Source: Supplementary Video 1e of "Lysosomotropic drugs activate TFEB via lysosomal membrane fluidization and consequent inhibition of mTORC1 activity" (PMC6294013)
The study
The authors treat cultured human cancer cells with lysosomotropic drugs (hydrophobic weak bases that accumulate in acidic lysosomes) and ask how these drugs affect lysosomes and the signalling linked to them, including cytosolic calcium.

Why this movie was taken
It belongs to a set of five (1a-e) following calcium in live U2OS human osteosarcoma cells: untreated, with siramesine, with chloroquine, and with drug after pre-treatment with the calcium chelator BAPTA-AM. Here cells were pre-treated with BAPTA-AM (10 µM, 30 min) and loaded with the calcium dye Fluo-8-AM (3 µg/ml, 30 min; brighter when calcium rises). The drug is probably chloroquine (100 µM), judging from the order of the set; siramesine (10 µM) is not excluded. Single greyscale panel, fluorescence microscope (InCell Analyzer). The printed clock runs from 00:00 to 15:00 (min:s). The legend says one image every 30 s, but the file's 46 frames suggest about 20 s. The exact moment of drug addition and the scale are not given.

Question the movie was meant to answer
Does the calcium dye signal change over 15 min in chelator-loaded cells exposed to the drug, and if so when and in which cells?

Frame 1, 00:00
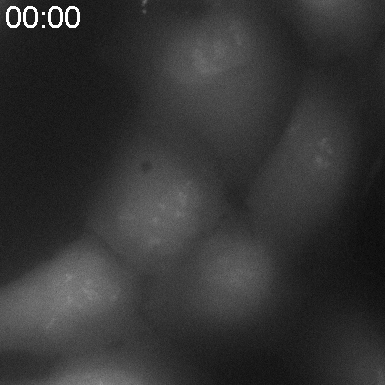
These U2OS cells normally hold cytosolic calcium near 100 nM, with pumps exporting it or loading it into the ER, while lysosomes keep a smaller store of their own. Lysosomes also keep an acidic lumen, which traps weak bases such as chloroquine (the probable drug here) by protonation; the resulting pH rise and swelling could release calcium. Here the cells have also taken up BAPTA-AM, and their esterases should have trapped BAPTA in the cytosol, where it binds calcium in competition with Fluo-8. The experiment therefore asks whether any drug-evoked calcium rise still reaches the dye.

At the start the cells look quiet: Fluo-8 gives a low, diffuse glow through each cell body, and no cell stands out as if firing a calcium transient. The elongated cell at lower left is moderately brighter than its neighbours, but Fluo-8 is not ratiometric, so uneven dye loading or cell thickness could explain this as well as higher calcium. Several cells carry clusters of faint puncta, probably dye caught in organelles, possibly lysosomes, rather than local calcium release. The central cell has one small round spot that excludes dye, perhaps a vacuole or lipid droplet. One frame cannot show whether drug is already present.

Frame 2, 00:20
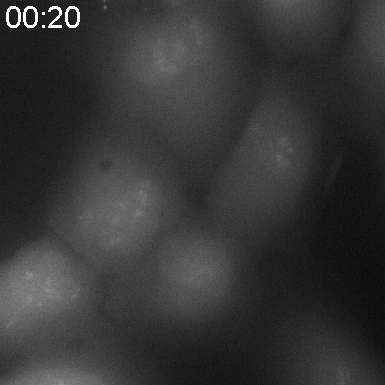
The cells' cytosolic calcium stays quiet over these 20 s: Fluo-8 keeps the same low, diffuse glow in each cell that can be followed, with no flash, wave or spreading rise. The cells did not migrate; the whole field shifted together, keeping every cell's spacing and shape. This could come from handling the plate, perhaps to add drug, but nothing shows that.

The brighter elongated cell keeps its lead over its neighbours without rising or fading, which slightly favours uneven dye loading or thickness over a brief calcium spike. The puncta stay clustered in the same part of each cell, with only slight rearrangement in the central cell, which could be organelle movement along microtubules or a small focus change. The central cell's dye-excluding spot also persists, so it is a real structure. This flat signal fits BAPTA buffering, but equally fits drug that is absent or has not yet acted.

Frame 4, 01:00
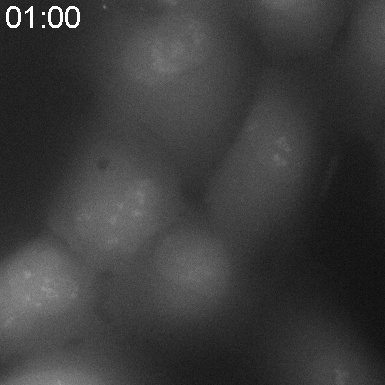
The U2OS cells still show no calcium transient a minute into the recording: Fluo-8 stays diffuse and low in every cell, and their brightness ranking is unchanged. The slight lift in signal is shared by the gaps between cells, so it reads mostly as background rather than calcium release. Buffering by BAPTA remains a good explanation, but so does drug that is absent or has not yet reached the lysosomes in effective amounts.

The clearest activity is at the cell margin. Beside the right-hand cell, a faint streak lengthens, thins and turns more upright over the 40 s, more than the small shift shared by the whole field. It is probably a membrane ruffle or folded edge of a thin lamella, remodelled by actin, which would mean the cells remain motile. That cell's puncta keep their cluster, contrast and size, so they do not show the enlargement expected of drug-swollen lysosomes.

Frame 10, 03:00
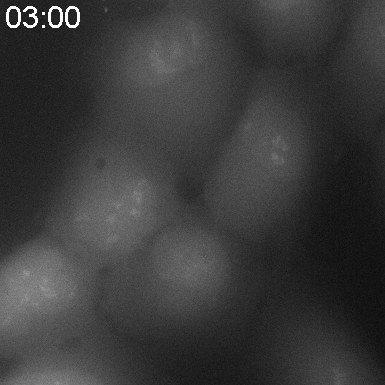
The U2OS cells go another two minutes without a calcium transient. Fluo-8 stays low and diffuse in every cell; it drifts up until about 01:40 and back down by 03:00, in cells and gaps alike, which points to a changing background rather than coordinated calcium release and export. Sampling every 20 s could miss a very brief spike, but a sustained rise would show. BAPTA buffering still fits, though the timing of drug addition remains unknown.

The cells' margins change more than their calcium signal. The streak beside the right-hand cell fades by about 02:00, which fits a transient ruffle flattening or leaving focus. The fringe beyond the upper cell's outer end starts to dim, probably because thin cytoplasm there withdraws, although an out-of-focus neighbour moving away could look the same. The small pocket between the upper, central and right-hand cells becomes better defined as overlapping edges draw back a little. The puncta keep their arrangement and size, so no lysosomal swelling is evident at this resolution.

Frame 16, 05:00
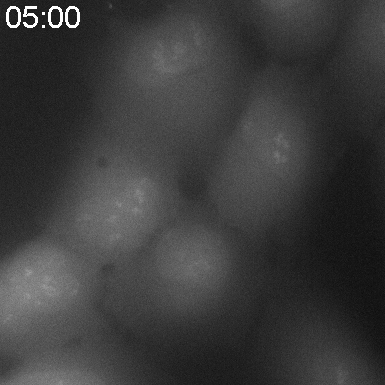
The U2OS cells remain free of calcium transients through five minutes. Fluo-8 stays low and diffuse in every cell, with no flash or wave, and the elongated cell keeps its lead, further favouring uneven loading or thickness over a passing spike. The earlier dimming reverses after about 03:20 into a slight rise shared by cells and gaps, so it was not progressive dye loss. If drug is present, any released calcium is being bound by BAPTA, cleared by pumps, or is too small or local for the dye to report; drug that is still absent would look the same.

The upper cell changes most: the fringe beyond its outer end keeps dimming, leaving its body more sharply bounded, as expected if thin cytoplasm is being pulled in, though an out-of-focus neighbour leaving is possible. The puncta of all followed cells hold their clusters without enlarging, as tethered or slowly moving organelles would. The central cell's dye-excluding spot persists and no similar ones clearly appear, so there is no visible vacuolation. The pocket between the upper, central and right-hand cells stays open.

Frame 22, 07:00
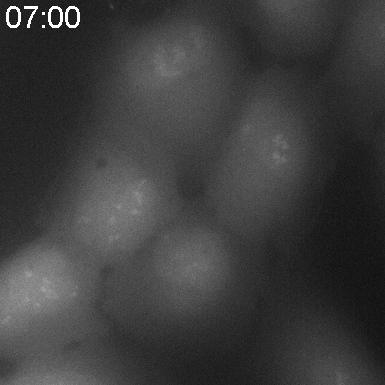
The U2OS cells still show no calcium transient at seven minutes, but their Fluo-8 signal is creeping upward. Above the cell-free background, the elongated, right-hand and upper cells gain roughly 5% over these two minutes, the central and lower cells less. So slow a lift could be a small calcium rise, cells becoming thicker, or added out-of-focus light, and is far from a large global release. If drug arrived early, BAPTA and the pumps may be holding calcium down, but the unknown addition time leaves untreated cells as an alternative.

The cell at the lower border of the field begins to dim and draw back while its neighbours brighten, so this is not a whole-field effect; it is probably retracting its edge. The upper cell's puncta keep the same curved cluster with a separate small group beside it, and puncta elsewhere keep their arrangement without enlarging, so organelles are being held in place rather than gathered. The central cell keeps its single dye-excluding spot, with no visible vacuolation to suggest drug injury.

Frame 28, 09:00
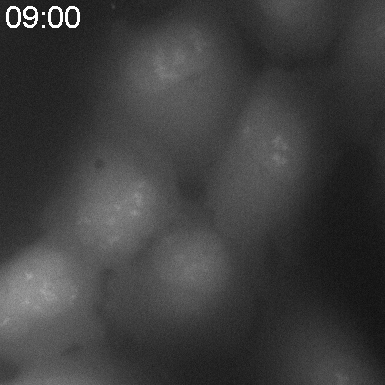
The cell at the lower border of the field is now clearly withdrawing: its bright edge recedes and its signal falls, and a dark gap follows it beside the elongated cell. Actin-driven retraction would produce this over minutes; a fall in calcium alone would not move the edge. The other U2OS cells show no calcium flash or wave. Their Fluo-8 continues its slow climb, by only about 2 to 4% over two minutes above background, and the elongated cell keeps its lead. BAPTA may be absorbing a release, or there may be little release to buffer; this movie alone cannot separate these.

The right-hand cell's outer margin also stays active. A faint pointed fold appears there at about 07:20 to 08:20 and then flattens, probably another ruffle, so lamella remodelling continues with chelator loaded. Organelle positions are stable: the puncta of the upper, central, right-hand and elongated cells keep their arrangement and size. The central cell's dye-excluding spot persists alone, so vacuolation is not visible.

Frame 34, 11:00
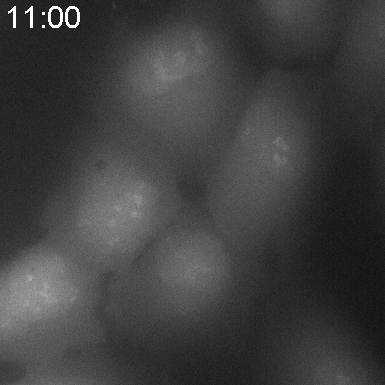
The cell at the lower border keeps retracting through eleven minutes, leaving only a dim edge and about two thirds of its starting signal at the border. Meanwhile the upper cell becomes more compact: its body narrows slightly and its flanks dim as its centre brightens. Concentrating the same dye in a thicker body would raise Fluo-8 without any calcium rise. The elongated cell is steady and the right-hand cell gains about 2%, so again no cell shows a flash, wave or abrupt rise. If drug was added early, it has produced no large calcium load that the dye can report; BAPTA could be absorbing a release, or release may be small or late.

The puncta of the upper, central, right-hand and elongated cells keep the same arrangement, contrast and size, so organelles are neither being redistributed nor visibly swelling. The central cell's outer margin stands out slightly more near the elongated cell, perhaps through slow lamella adjustment. Its dye-excluding spot remains single, so vacuolation is still not evident.

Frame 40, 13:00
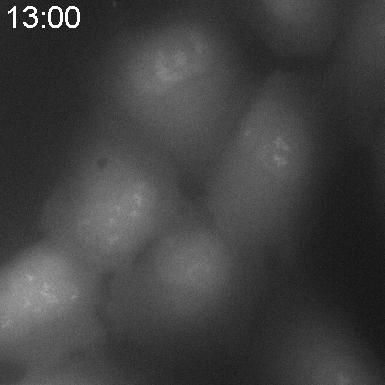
The U2OS cells pull apart along one border in these two minutes: the gap between the upper cell, the right-hand cell and their outer neighbour darkens and widens as thin edges withdraw. The upper cell narrows a little further, which suggests mild contraction rather than full rounding. The cell at the lower border, now dim, has almost stopped retracting.

No cell shows a Fluo-8 flash, wave or abrupt rise through thirteen minutes, and the elongated cell keeps its lead. The right-hand cell gains another few percent above background without narrowing, so a small slow calcium rise there is possible, although out-of-focus light or thickness could explain it. This does not reveal whether BAPTA is absorbing a release, and late drug addition is still possible.

The organelles are nearly static: the puncta of the upper, central, right-hand and elongated cells keep their arrangement without clear enlargement. The pocket between the upper, central and right-hand cells is no deeper than before, so edges are not withdrawing everywhere. The central cell's dye-excluding spot is still single, and no cell visibly vacuolates.

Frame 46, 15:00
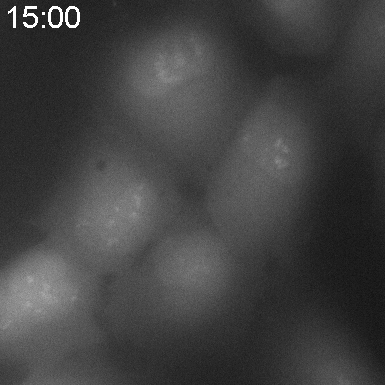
The U2OS cells finish the recording without a Fluo-8 flash, wave or abrupt rise, but not at their starting brightness. Above the cell-free background, the upper and right-hand cell bodies end about a third brighter than at 00:20, the elongated and central cells about 15% brighter, and the lower cell barely changed. During these last two minutes only the right-hand cell still edges upward, while the central cell falls slightly. The upper cell has narrowed, so much of its gain probably comes from compaction; the right-hand cell has not, so it is the best candidate for a small slow calcium rise. If drug was present for most of this time, it caused no large global rise that the dye could report. That fits BAPTA absorbing a release, but a final ionophore pulse would be needed to show the dye could still respond.

The gap between the upper cell, the right-hand cell and their outer neighbour opens further as edges withdraw. The upper cell's puncta keep their curved cluster, and the others also stay in place without enlarging. The central cell's outer margin seems to reach slightly farther out, perhaps as a thin lamella spreads. Its dye-excluding spot stays single, and no cell visibly vacuolates or fully rounds.

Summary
U2OS cells keep cytosolic calcium low by pumping it out or into the ER, and their acidic lysosomes hold a smaller store. Weak bases such as chloroquine, the probable drug here, become trapped in lysosomes and could release that calcium; in HEK cells other weak bases raised calcium from the ER through cytosolic pH instead [PMC6382017]. BAPTA should bind much of either release before Fluo-8 does.

From 00:00 to 15:00 no cell showed a Fluo-8 flash, wave or abrupt rise. A shared background lift rose to 01:40, dipped by 03:20 and then climbed slowly. Above that background, the upper and right-hand cell bodies ended about 35% brighter than at 00:20, the elongated and central cells about 15%, and the lower cell about 7%. The upper cell narrowed by about 14% after 05:00 and its total signal rose only about 7%, so compaction explains much of its gain. The field shifted once by 00:20, perhaps from plate handling.

Edges were the most active part. A ruffle-like streak was gone by about 02:00, and a similar fold appeared near 07:20 to 08:20. The upper cell's outer fringe dimmed from about 02:00 to 07:00. The cell at the lower border retracted mainly from 07:00 to 11:00, and a gap beside the upper and right-hand cells opened after 11:00. Puncta stayed in place, and no cell visibly vacuolated.

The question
No abrupt or large calcium response appeared, so there is no clear onset. The right-hand cell's slow gain, without narrowing, is the best candidate for a small response, but thickness or out-of-focus light could cause it. In the untreated movie the followed cells ended between about 35% lower and 10% higher. In the chloroquine-only movie one of five measured cells doubled, mostly after 11:00, while the others stayed flat or fell; with siramesine alone one cell more than doubled late. The absence of a doubling here therefore fits BAPTA buffering but does not prove it: few cells respond even without chelator, and drug timing is unknown. Many fields per condition, plus ionophore to prove the dye still responds, would settle it.

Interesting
1. Puncta persist here at full contrast without enlarging, but fade in the chloroquine-only movie. If they are lysosomes holding dye, BAPTA may preserve their contents, or those cells may have left focus. Confidence is moderate that they are organelles and low for the rest. Test with LAMP1 or LysoTracker colocalization, z-stacks and bafilomycin, with and without BAPTA.

2. The upper cell compacts as it brightens, so shape can imitate a calcium rise in a non-ratiometric dye. Confidence is moderate. Test with a calcium-insensitive cytosolic dye, or Fura-2, in the same cells.

3. Cell margins ruffle and retract despite chelator loading. Actin turnover may continue with calcium buffered, or local calcium signals may escape BAPTA; the untreated movie also shows a retracting cell process, so drug is not required. Confidence is high for edge movement and low for cause. Test with LifeAct and a membrane-targeted calcium sensor at several BAPTA doses.

